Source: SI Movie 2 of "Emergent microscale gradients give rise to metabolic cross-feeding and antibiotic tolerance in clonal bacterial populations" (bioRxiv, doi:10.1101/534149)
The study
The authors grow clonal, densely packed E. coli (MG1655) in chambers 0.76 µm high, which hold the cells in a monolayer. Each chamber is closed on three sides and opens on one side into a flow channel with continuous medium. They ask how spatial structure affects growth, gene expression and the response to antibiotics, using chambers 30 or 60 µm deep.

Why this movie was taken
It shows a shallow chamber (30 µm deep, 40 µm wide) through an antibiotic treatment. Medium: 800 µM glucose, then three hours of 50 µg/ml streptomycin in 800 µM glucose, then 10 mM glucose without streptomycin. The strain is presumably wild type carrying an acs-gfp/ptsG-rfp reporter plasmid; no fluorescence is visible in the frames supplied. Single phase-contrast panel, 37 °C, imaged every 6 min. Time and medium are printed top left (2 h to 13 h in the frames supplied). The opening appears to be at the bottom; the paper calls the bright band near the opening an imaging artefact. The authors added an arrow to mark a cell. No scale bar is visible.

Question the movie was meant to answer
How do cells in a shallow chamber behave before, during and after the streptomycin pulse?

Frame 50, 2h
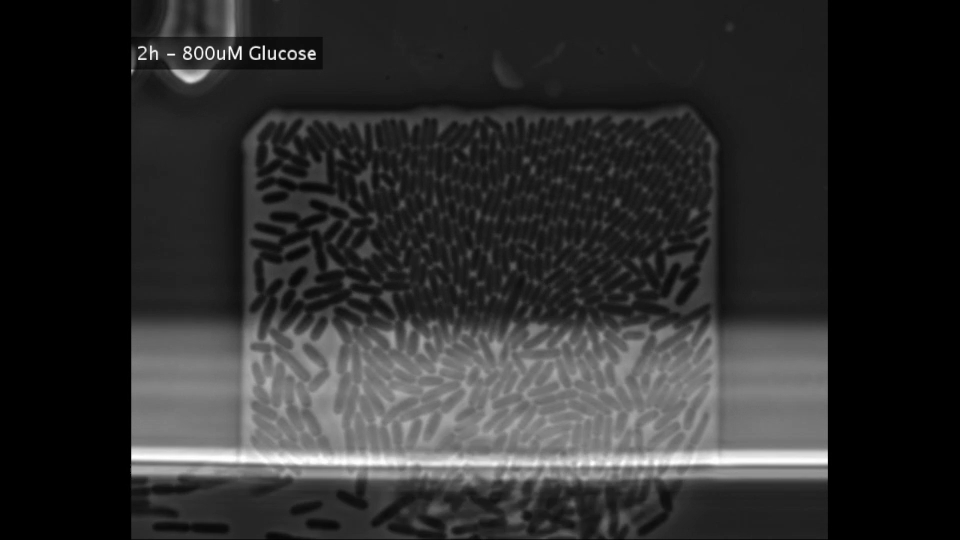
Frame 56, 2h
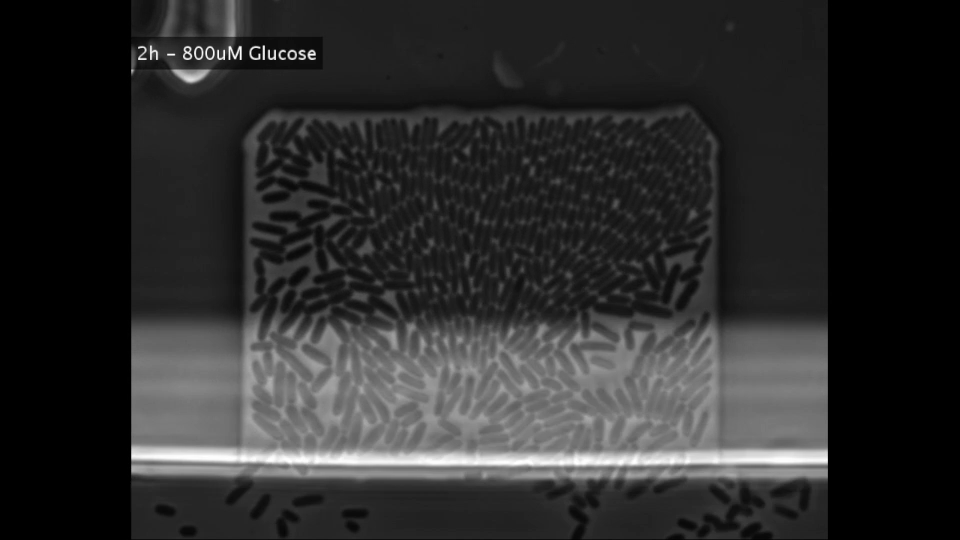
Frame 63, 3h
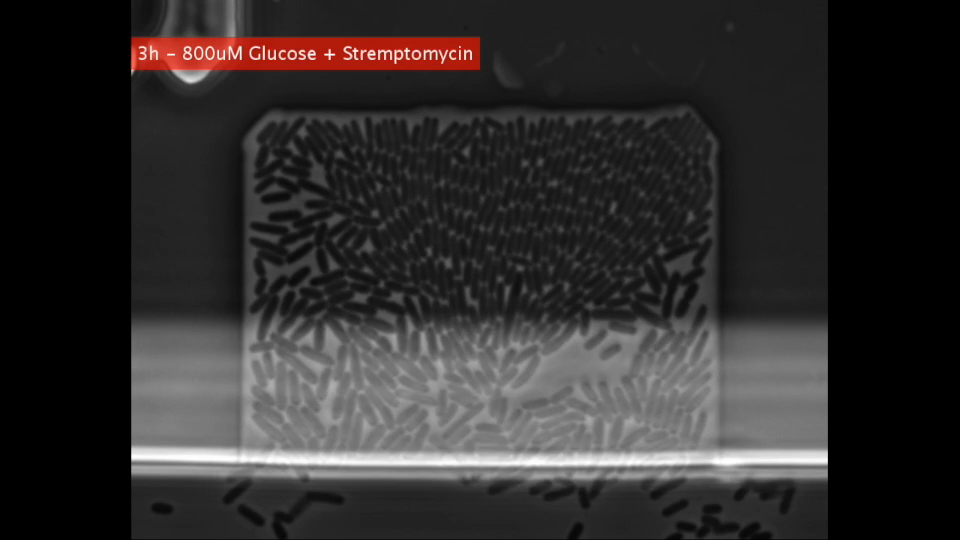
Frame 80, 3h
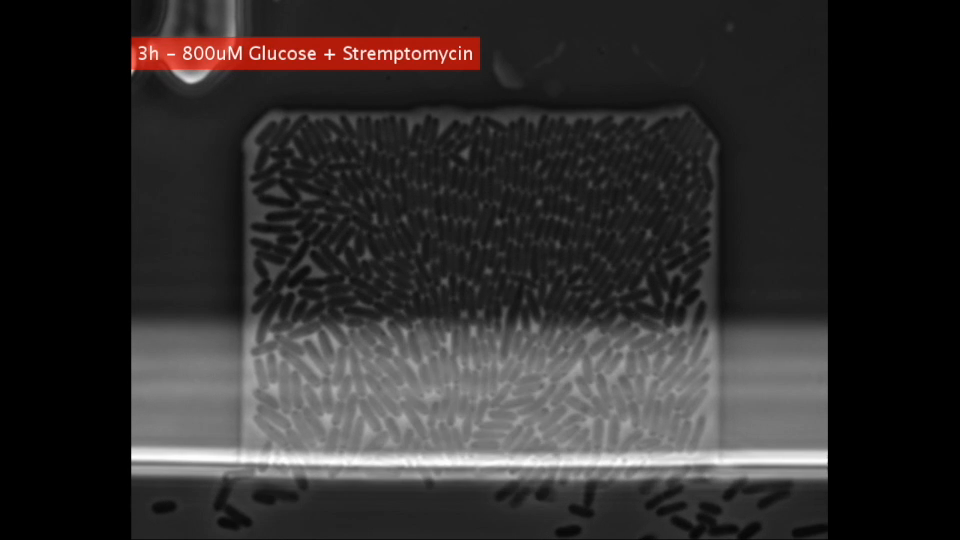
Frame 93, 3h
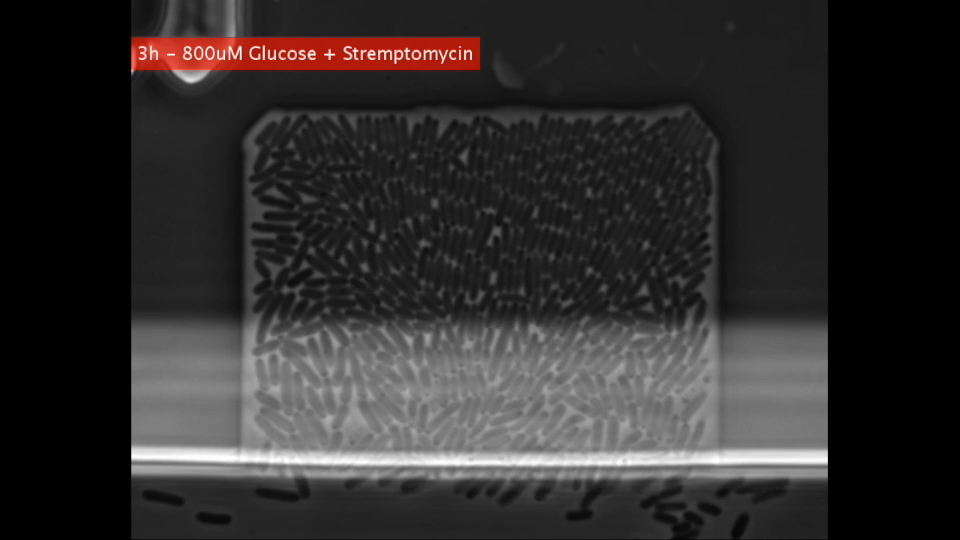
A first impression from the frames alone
Interior cells may elongate through most of the drug pulse without dividing. Frames: the slim rods stand in regular bands that remain recognisable as they spread apart. My notes put the spacing at about 2.1 µm at 2.4h and 3.1 µm at 5h, a 1.5-fold rise. Inference: the deep half's reported area growth (about 0.13, then 0.2, then 0.1 per hour) compounds to roughly 1.4-fold, so longer rods could account for nearly all of it with few divisions. Septation may lag elongation after an improvement in nutrients, or streptomycin may stop division before elongation. The cells do not become classical filaments, so this would be easy to miss.

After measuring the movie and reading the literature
Deep-lying packed bacteria lengthen with few divisions
In the deep part of one crowded chamber, 47 bacteria that could be followed cleanly lengthened about 1.44-fold, starting about half an hour before the labelled start of streptomycin and ending about 1.2 hours into it, while only 1 to 3 of about 24 unselected cells divided; whether the drug or a change in food caused this is untested.

Two things the claim needs are missing: a drug-free chamber and the time at which the drug reached the cells. Neither is in the data, so the cause is untested. What follows is what can be seen in the deep half of one shallow chamber.

Tracked interior cells neither lengthen nor spread between 2.0 and 2.4 h, although they had grown at 0.1-0.2 per hour before that, as far as the dim opening frames show. From about 2.4 h they lengthen. The rate peaks at 0.27 per hour at 3.0-3.5 h and is near zero by 4.5 h. The drug label appears at 3 h. The lengthening thus begins before the label and ends about 1.2 h into a three-hour pulse, so the first reader's 'through most of the pulse' is wrong.

The size is as the first reader guessed. Forty-seven of 98 tracks were clean; they went from 2.19 to 3.12 µm, 1.44-fold in the 45 measured at both ends. Dark bodies lengthened and gaps did not. Area grew 1.48-fold in the two deepest bands and 1.25-fold in the next, so only in the deepest two do longer cells explain nearly all the growth.

Divisions were few there. With no length filter, 1 clear and 2 doubtful divisions were read in about 24 of 27 cells, where proportional division would give about 11. In the wider set it was about 4 of about 70, but 12 jumping tracks nearer the opening were never viewed and some may have divided. Untracked snapshots show a smaller rise, only partly explained by splitting of long cells. The true fold may be below 1.44.

SI Movie 1 repeats the lengthening by depth: front 1.37-fold by 4.0 h, middle 1.38-fold by 6.0 h, back unchanged until 5.2 h. It does not clearly repeat the low division count: 2-3 of 10 viewed front cells appear to divide.

The best explanation, held at about 55%, is ordinary: growth resumes after better supply, cells enlarge first, and the drug ends growth before most divide. Simple recency of birth, or a drug block on division, could each do part or all of it. Some cells pass 4 µm undivided (6 of 45).

The paper reports faster growth of deep-chamber back cells during the drug and credits nutrient freed by dying cells. In what I read it gives no division counts or lengths. The onset before the label sits awkwardly with that account, unless the label lags the switch. The one related paper I opened uses sub-inhibitory streptomycin and cells that keep dividing. The modest point left is that area growth around this pulse is not proliferation.

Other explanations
1. Streptomycin stops division before elongation: about 20% as main cause, likely a contributor after 3 h. For: fastest elongation (3.0-3.5 h) and the long undivided cells fall in the labelled drug period. Against: onset precedes the label; 1 clear division of about 24 occurs at about 3.6 h.
2. No delay at all: cells born recently near 2 µm had not reached division length when growth stopped: about 20%. For: 5 of 27 unfiltered seeds (0, 5, 19, 24, 25) appear to halve shortly before or around 2.07 h, in dim frames, and median end length is only 3.1 µm. Against: 6 of 45 cells exceed 4 µm.
3. Artefact: under 5% for lengthening (gaps, axis and the 1.00 back zone checked); more for the exact fold and the division count, because of selection, unviewed tracks and the snapshot disagreement.

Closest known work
Only one paper was opened. PMC3527273 (passages): single E. coli under low streptomycin (<4 µg/ml) in microfluidics. Same: drug, species, single-cell growth by time lapse. Differs: below inhibitory dose, cells go on dividing, no packed chamber, and no lengthening with few divisions in the passages read. Left as new relative to it: the length and division counts in packed cells around a lethal pulse.
Search openings only, not opened: PMC3723540 (OpgH delays division in rich nutrient), PMC2377270 (division of cells leaving stationary phase), PMC9093743 (nutrient gradients and drug response in colonies). That division lags mass growth after a nutrient shift-up is textbook knowledge, not opened here.

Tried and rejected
Three whole-field segmentations: the Hessian one left gaps or merged neighbours, the oriented-ridge ones joined cells; their counts and medians were not used (the medians in a check do not rise, and the a check median rises only from 1.75 to 2.02 µm with most cells rejected). First tracker slid off rotating cells; one run returned nothing; one validation run stopped on a missing key. Untracked snapshots split long cells more often late, which does not fully explain their smaller rise. Counting cells in an advected quadrilateral gave no usable count; spacing of chosen cell pairs rose 1.35 to 2.42-fold, too variable to use. Wider end gaps and rotation were tested and rejected.

